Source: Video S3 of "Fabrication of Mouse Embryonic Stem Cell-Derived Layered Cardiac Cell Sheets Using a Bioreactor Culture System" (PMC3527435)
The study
The authors grow mouse ES cells as embryoid bodies in stirred suspension bioreactors, compare ways of exchanging the medium, select for cardiac cells with a drug, and test the cells for use in tissue engineering.

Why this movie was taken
It is part of the check on the cells that remain after drug selection. The line used for selection is R1 mouse ES cells, which express EYFP in all cells and a neomycin-resistance gene under the cardiac α-myosin heavy chain promoter. G418 (400 µg/ml) was given from day 10 to day 18 of differentiation, so cells not using that promoter should be killed. The text cites the movie with the 1-L, continuous medium exchange culture; whether this sample also had noggin and GCSF is not stated. Single panel, apparently phase contrast overlaid with green-yellow fluorescence, probably the EYFP, which would mark all cells of the line and not only cardiac ones. The cells look attached to a dish. Frame interval, time after plating and scale are not given.

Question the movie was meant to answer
What do the cells left after G418 selection do in culture, and do they all behave alike?

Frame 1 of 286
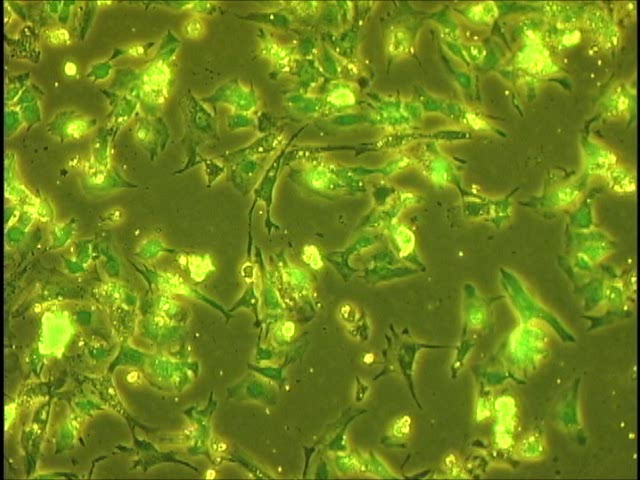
These are the cells that survived G418, now attached to a dish as single cells and small, partly connected patches. G418 stalls protein synthesis by acting on the ribosome, and only cells that drove neomycin resistance from the α-myosin heavy chain promoter should have inactivated it, so the survivors should be mostly cardiomyocytes. In such cells, a spontaneous action potential lets calcium in, the sarcoplasmic reticulum releases more, and the sarcomeres shorten; where gap junctions form, neighbours can fire together. The movie asks whether these cells beat, and whether they share one rhythm.

The population already looks mixed. Some cells are spread and polygonal, some are long spindles with thin processes, and others are compact, rounded or clumped. The probable EYFP signal is strong in thick cells and clumps and faint in several thin, branched cells, which may reflect cell thickness as much as expression; since EYFP marks the whole line, it cannot tell us which cells are cardiac. The thin, branched cells could be immature cardiomyocytes or non-cardiac escapees. Many cells are granular, and small refractile bodies lie among them, probably vesicles and debris from dying cells. Cell-free gaps separate many patches, but thin processes cross some of them, so any electrical coupling would depend on which cells truly touch. One still frame cannot show contraction.

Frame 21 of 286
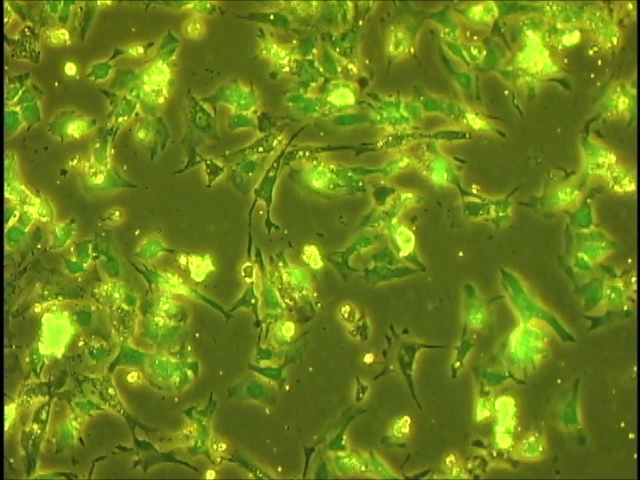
Many of the surviving cells are beating, and they do not share one rhythm. Each beat is a small twitch: a cell body or its granules shift toward one point for two or three frames and spring back to the same place, while the dish and the debris on it stay still. This rapid, repeated shortening and relaxation is what calcium-triggered sarcomeres produce, so the moving cells are almost certainly cardiomyocytes, although some may only be pulled by a contracting neighbour.

Several pacemakers are running at once. The crowded patch, the thick cell beside the broad spindle and the dense group around a large triangular clump each beat about three times in this stretch, whereas the connected patch in the middle of the field manages two and a column of compact, very bright bodies four. Adhesions hold the cell edges, so outlines barely change and the beats are easy to miss by eye. The thin, branched cell in the open area shows no twitch. No cell visibly migrates, divides or detaches, which fits an interval of seconds.

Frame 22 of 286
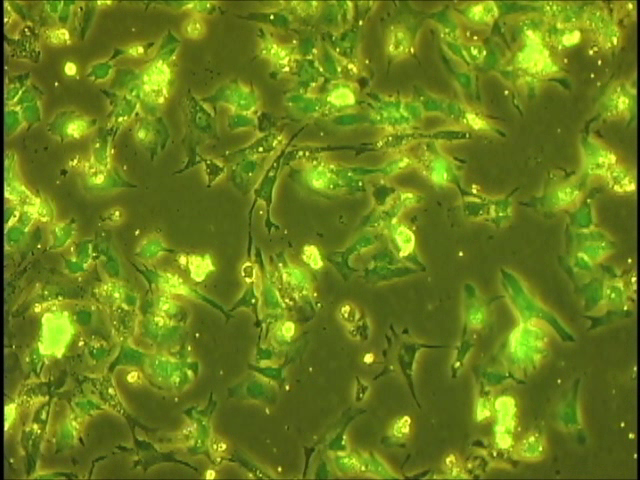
The beating survivors are caught out of step with one another in this single frame step. The crowded patch and its large clump reach the peak of a twitch now, and so does the thick cell beside the broad spindle, whose body is drawn toward its contact with the spindle. The group around the triangular clump, by contrast, is relaxed between beats, and the small spread cell with two pointed arms beside the crowded patch has just finished relaxing. If one action potential spread through the whole culture, these cells should all shorten within a frame or so of each other.

The thick cell's fringed edge shifts little while its body moves. Myofibrils pulling against fixed peripheral adhesions would give this pattern, with the displacement largest inside the cell. The thin, branched cells stay still.

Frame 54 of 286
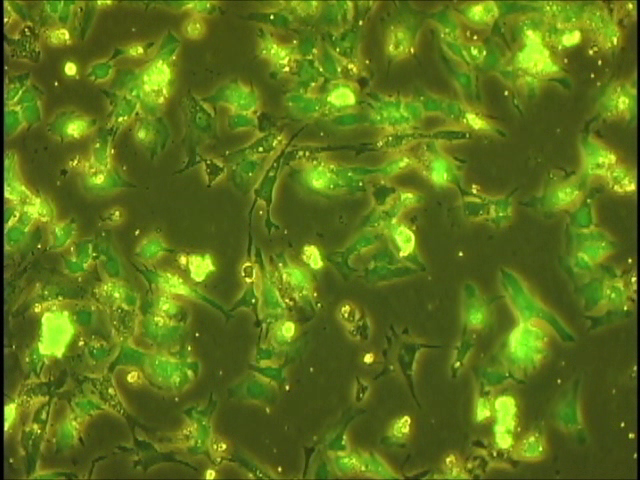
Most beating groups keep their own pace, but some skip beats. The crowded patch, the thick cell and the long cell chain each twitch about six times in this stretch, near one beat every six frames. The patch in the middle of the field twitches at frame 27 and then falls silent to the end of the interval, while its neighbours carry on. The group around the triangular clump also pauses after frame 44. Such gaps could come from a pacemaker cell that fails to reach threshold or from conduction block at a weak junction; the movie cannot tell which.

The frame rate is not given. Isolated mouse ES-derived ventricular-like cells beat about 1.3 to 1.7 times a second in other work [PMC6042741], so a beat every six frames would fit a recording of roughly ten frames a second better than ordinary video speed. The long, thin processes bridging the central patches hold their course. The slight overall dimming is not a calcium signal, since EYFP here is only a lineage label.

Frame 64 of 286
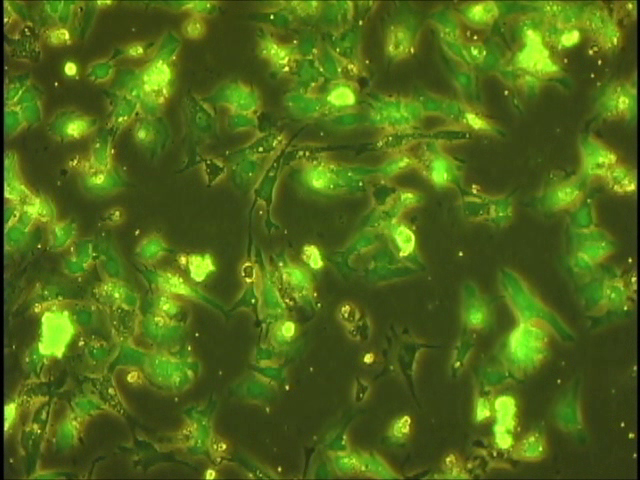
The crowded patch beats as a unit, so touching cells here do share a rhythm. Its spread cells, the tapering spindle, the broad cell at the free edge and the large clump move together at about frame 60, one beat after frame 53, and then relax. Gap junctions between neighbours would explain this agreement. The clump moves with the others, but it could be carried by the contracting cells beneath or beside it, so its own contraction is not established.

The silent patch in the middle of the field starts again at frame 55, after missing about two beats at its earlier pace. The group around the triangular clump also resumes, at frames 56 and 63, with its widely spaced members in step. A pause followed by a coordinated restart suggests that one source drives each group. The groups do not wait for one another: their beats fall at different times.

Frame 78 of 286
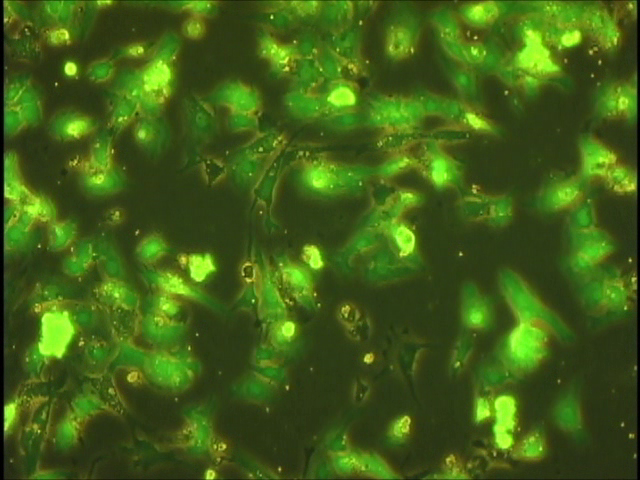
The crowded patch keeps a steady beat, with twitches at about frames 66, 72 and 78, while the group around the triangular clump twitches at 70 and is then quiet to the end of the interval. These groups therefore respond to different pacemakers, one steadier than the other. The softer outlines are not cells relaxing or letting go, because phase detail fades gradually across the whole field, as it would if the transmitted light were being turned down, while the beats go on through it.

With the phase image weaker, the cells begin to separate by probable EYFP. Spread cells, the broad spindle and the clumps stand out, whereas the thin, branched cells and the long central processes lose contrast but can still be followed. They seem to carry little signal, perhaps because they are thin or because the transgene is partly silenced. Neither makes them non-cardiac: α-myosin heavy chain promoter activity, not EYFP, gave resistance.

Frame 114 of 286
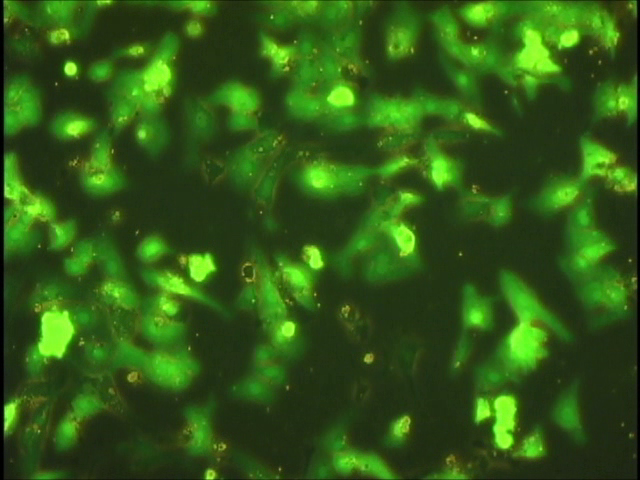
The thick cell and the broad spindle beat as a coupled pair, about six times in this stretch. At each beat their bodies move toward the place where they meet, the thick cell up against the spindle and the spindle's body back toward the thick cell, while the spindle's far tip stays nearly fixed. The pair shortens by only about a hundredth of its length. This fits two joined cardiomyocytes contracting together, although the spindle could be partly dragged. The thick cell's scalloped, finger-like edge is now clear in EYFP and is probably made of thin, adherent extensions.

The phase image fades steadily, leaving mainly the probable EYFP, so the rising contrast does not report a cell response. The thin, branched cells and long central processes now nearly disappear, yet broad, flat cells in the central patch remain clearly fluorescent. Thinness alone is therefore a weak explanation. The faint cells may have silenced the transgene, leaked cytosolic EYFP while dying, or, less probably, come from outside the line.

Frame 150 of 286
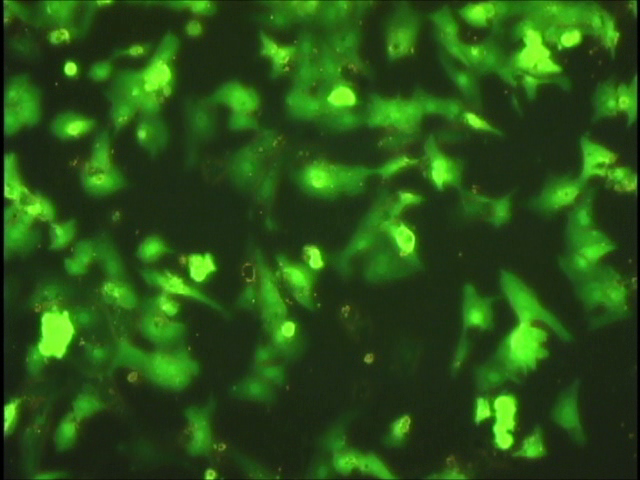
The cells keep beating after the phase image has almost gone, so the twitches are real movements of EYFP-filled cytoplasm and not a flicker of transmitted light. The small spread cell with two pointed arms beside the crowded patch twitches about every eight frames, the last time at frame 149, and a bright spread cell several cell lengths along the same margin twitches with it almost to the frame. A shared rhythm at that distance suggests a conducting path, possibly through cells I cannot follow.

The probable EYFP also shows which cells still hold their cytosol. Several small refractile bodies, including the ring-shaped one, remain as outlines with little signal of their own, and are probably debris or dead cells. The clumps stay intensely fluorescent, so their membranes are probably intact. The weakly labelled cells are not uniform: the long central bridging cell keeps a faint but real signal, whereas the small branched cell beside it has nearly vanished. Low expression suits the former, and silencing or leakage the latter.

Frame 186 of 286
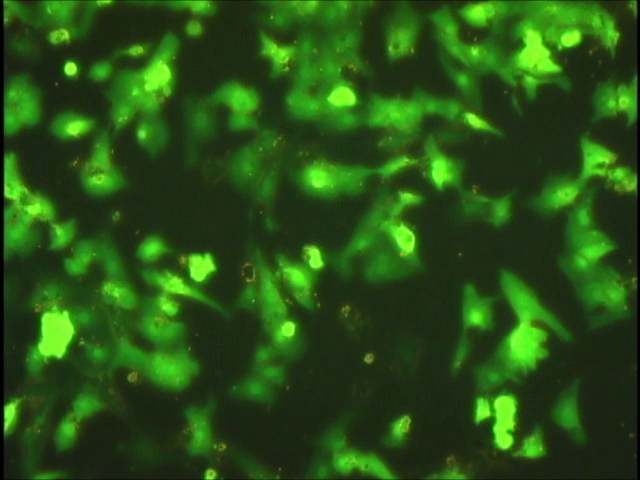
One rhythm stops and restarts while its neighbours carry on. The two-armed spread cell and its distant partner miss about two beats together, from frame 149 until they resume at 172 to 173. A synchronous pause and return is strong evidence that one source drives both. The thick cell and spindle also come late once, waiting ten frames after 165 where six is usual.

The central chain shows two rhythms meeting. Its long cell, slender bright cell and compact neighbour twitch together about every six frames. The thin neck between them instead moves mostly with the patch it borders, which twitches about every nine to ten. The neck is probably tugged by that patch, so movement alone does not prove that a cell is firing, and close contact has not merged the two rhythms. In rat cardiomyocytes brought into contact, synchrony took about 90 minutes [PMC517946], so these contacts may be too young or may lack gap junctions.

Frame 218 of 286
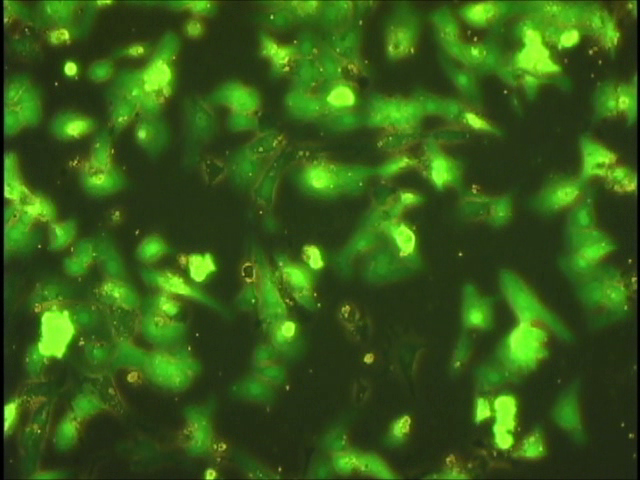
The group around the triangular clump beats together across a large part of the culture: its rounded bodies, the clump and the spread cells between them twitch within about a frame of each other, at about frames 189, 196, 203, 209 and 218. The first of these comes after a long interval, and all members keep that irregular timing, so the spacing is set once for the whole group and not by each cell. Electrical coupling explains this better than independent pacemakers.

As transmitted light returns, the weakly labelled cells reappear among their brighter neighbours. The small branched cell in the central gap and the granular, elongated cells below the crowded patch are still in place. They had neither withdrawn nor detached while they were hard to see. Their spread, anchored shapes make leakage from lysed cells less likely and favour low or silenced EYFP expression, although dead cells can stay attached for a while. The ring-shaped body, with its empty centre, still looks like debris, moved slightly by the beating patch beneath it.

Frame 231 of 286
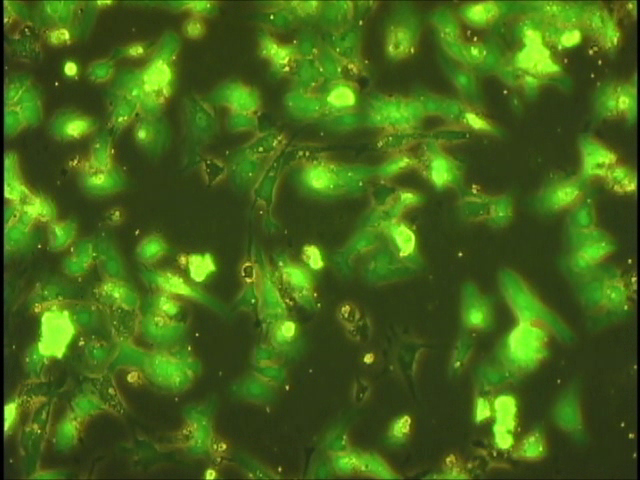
The slender, weakly labelled cell in the central gap does not twitch, and the cells on its two sides keep different rhythms. It sends one long process alongside the upper chain and another, much finer, down toward the patch beside the ring-shaped body. Their emergence is recovered contrast, not outgrowth, since they follow the courses seen early on. The chain twitches at about frames 222 to 223 and 229, and the patch near the ring-shaped body does not stay in phase with it, so any bridge here is too weak to lock them.

In other cultures fibroblasts can connect cardiomyocytes electrically, but slow the signal and let synchrony lapse [PMC3123623]. A coupled non-excitable cell also loads its neighbours. Whether this cell is cardiac or forms gap junctions is unknown; its lack of movement, even where a shift much smaller than the strongest beats would be noticed, suggests that it is either not contractile or silent.

The crowded patch beats at frames 222 and 228, with its granules, tapering spindle and clump moving together.

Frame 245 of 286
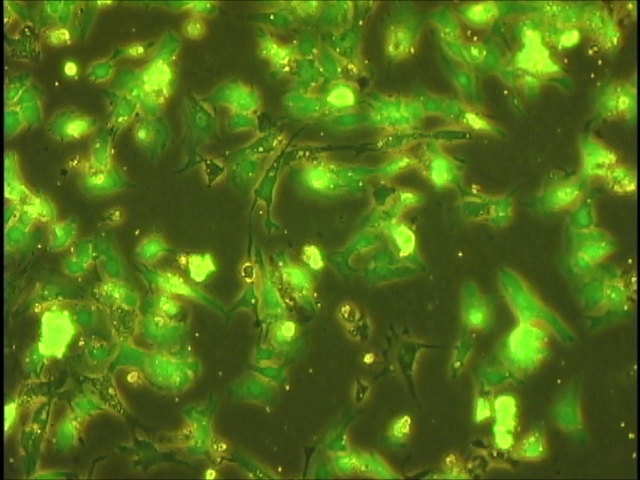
The crowded patch and the patch beside the ring-shaped body beat together, so they behave as one coupled group across an almost open gap. Both twitch about every six frames, at about frames 235 and 241 to 242 here, and they have kept the same timing so far. The tapering spindle's tail meets a process of the small angular cell below the ring-shaped body, which offers a path for current. Contact does not prove gap junctions, but beat-by-beat agreement makes coupling likely; another route is possible.

Some cells carry steady force as well. Where granular cells border the gaps below the clump, their free edges curve smoothly inward between anchored corners. In other adherent cells, non-muscle actomyosin tension produces such arcs without the calcium-triggered shortening of a beat. The same tension probably keeps the thin processes straight, so a taut process is no evidence of cardiac identity, whereas a twitch is.

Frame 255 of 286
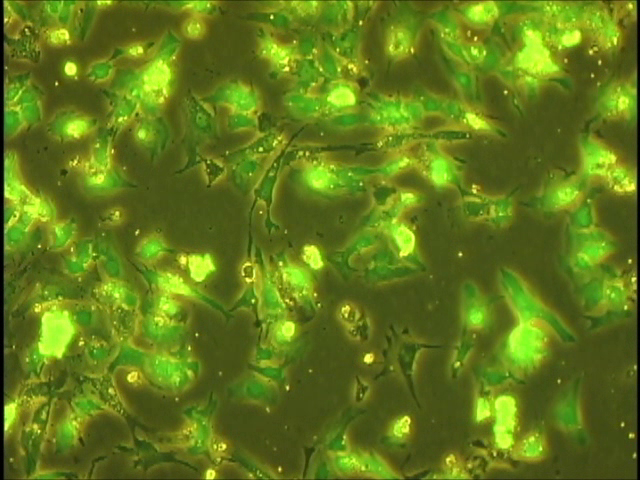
The granular cells below the clump twitch with the rest of the crowded patch, at about frames 247 to 248 and 252 to 253, so their many vesicles do not mark them as dead, detached or non-contractile. The vesicles could be lipid droplets or swollen lysosomes. Aminoglycosides accumulate in lysosomes in other cells, so lingering stress from G418 is possible, but so are culture ageing and uptake of debris.

The group around the triangular clump beats at about frame 246 and then stays quiet to the end of the interval, longer than its usual spacing of about seven frames, while the crowded patch keeps time. It has paused like this before, so its pacemaker is the less regular one. Each twitch is brief, lasting about two to three frames at half its height. If the recording runs near ten frames a second, that would be a few tenths of a second, a plausible duration for an immature mouse cardiomyocyte twitch; at ordinary video speed it would be only about a tenth.

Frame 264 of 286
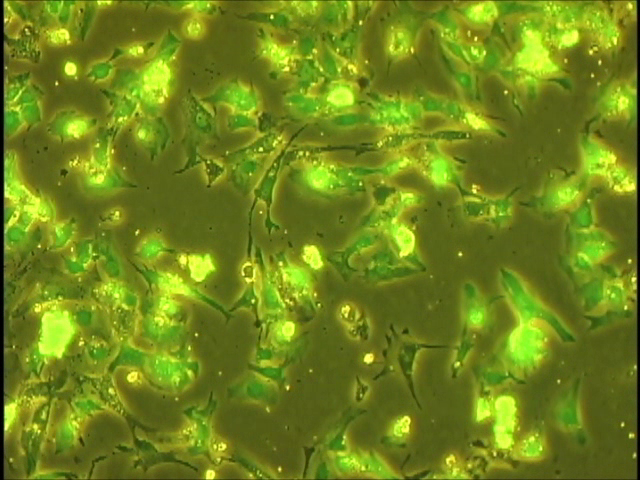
Not every survivor beats, and one that stands alone is convincingly still. By the large open gap, the compact oval cell with a finely spiked margin has no clear neighbour touching it, and its bright centre and edge keep their places where even a slight twitch would show. A non-excitable neighbour cannot be loading and quieting such a cell. If it is cardiac, it probably lacks its own pacemaker activity, waits longer than the movie so far, or has few working myofibrils. Across the gap, an arched, well-labelled cell does beat, at about frames 256 and 261 and about every five frames overall, with one of the most regular rhythms here.

Beside it, a weakly labelled, spread cell shows what looks like a single round nucleus. That argues against late apoptosis, in which nuclei usually fragment, and supports low or silenced EYFP expression over leakage. The small, dark, granular angular cell touching it has no such clear nucleus and could be stressed or dying. Neither feature tells us whether these two are cardiac.

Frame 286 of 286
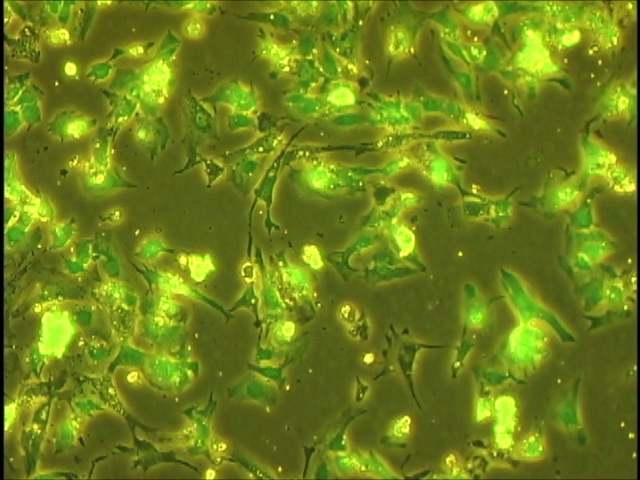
The thick cell beside the broad spindle is beating to the end, at about frames 267, 273 and 279, and it is contracting again in the last two frames. Its more ridged interior at frame 286 fits this phase, since at frame 264 it was between beats. The body is drawn toward the spindle, which moves with it, while much of the scalloped edge stays anchored, as expected when sarcomeres pull against peripheral adhesions.

Elsewhere the other rhythms run on independently. The crowded patch twitches about four times, the group around the triangular clump four, the central patch and the two-armed cell three each, and the bridging cell, the lone oval cell and the thin, branched cell not at all. The survivors therefore include many working cardiomyocytes, coupled within some groups but not across the culture. Showing whether the quiet cells are cardiac would need a sarcomere stain such as α-actinin, or calcium imaging for activity.

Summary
The cells left after G418 beat throughout the movie. In a beating cardiomyocyte, an action potential raises calcium and shortens the sarcomeres, and gap junctions can pass the rhythm to neighbours. Here each twitch is small, at most about two pixels, lasts two to three frames and ends with the cell back in place, while the dish and loose debris stay still. I saw no division, migration or detachment.

At least nine rhythms run side by side. Typical intervals range from about four frames, in a column of compact bright bodies, to about nine, in the central patch. Most groups beat about every five to eight frames. Several skip beats: the central patch is silent from frame 27 to 55, and the two-armed cell with its distant partner from 149 to 173. The frame rate is not given; rates of 1.3 to 1.7 beats a second in isolated mouse ES-derived ventricular-like cells [PMC6042741] would fit roughly ten frames a second, but this is a guess.

The transmitted light faded, was nearly gone at frames 150–186, then returned. Beating continued through the change, which also revealed large differences in probable EYFP between cells.

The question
The remaining cells contract spontaneously, so the movie supports successful selection of working cardiomyocytes, but they do not all behave alike. Some groups beat together: the crowded patch with the patch beside the ring-shaped body, the wide group around the triangular clump, and the thick cell with the broad spindle. Between most groups the beats are not synchronous. Other cells show no twitch, including the lone oval cell, the thin, branched cell and the long bridging cell. The movie cannot tell whether these are quiet cardiomyocytes or G418 escapees, because EYFP marks the whole line, and it cannot always separate a cell that contracts from one that is pulled. A few faint cells could not be judged.

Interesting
Groups in or near contact keep separate rhythms, as where the central chain meets the central patch. I am sure the rhythms differ but not why: gap junctions may be missing, too new, or blocked by non-cardiac cells. Isolated cardiomyocytes needed about 90 minutes of contact to synchronise in other work [PMC517946]. Following the same cells for a day, with connexin-43 staining and calcium imaging, would test this.

The two-armed cell and a bright cell several cell lengths away beat together and pause together. Shared drive is likely, but I cannot see the whole path, and it may run outside the field. Voltage or calcium imaging over a wider field, before and after cutting candidate links, would test it.

Some attached, branched cells nearly lose visible EYFP at frame 150, while broad, flat neighbours keep it; the thin, branched cell is among the faint cells and does not beat. The difference in signal is clear, its cause is not: transgene silencing, leakage from dying cells or a different origin. Genotyping picked cells, with EYFP antibody, viability and α-actinin staining, would separate these, and would show whether the quiet cells are cardiac.

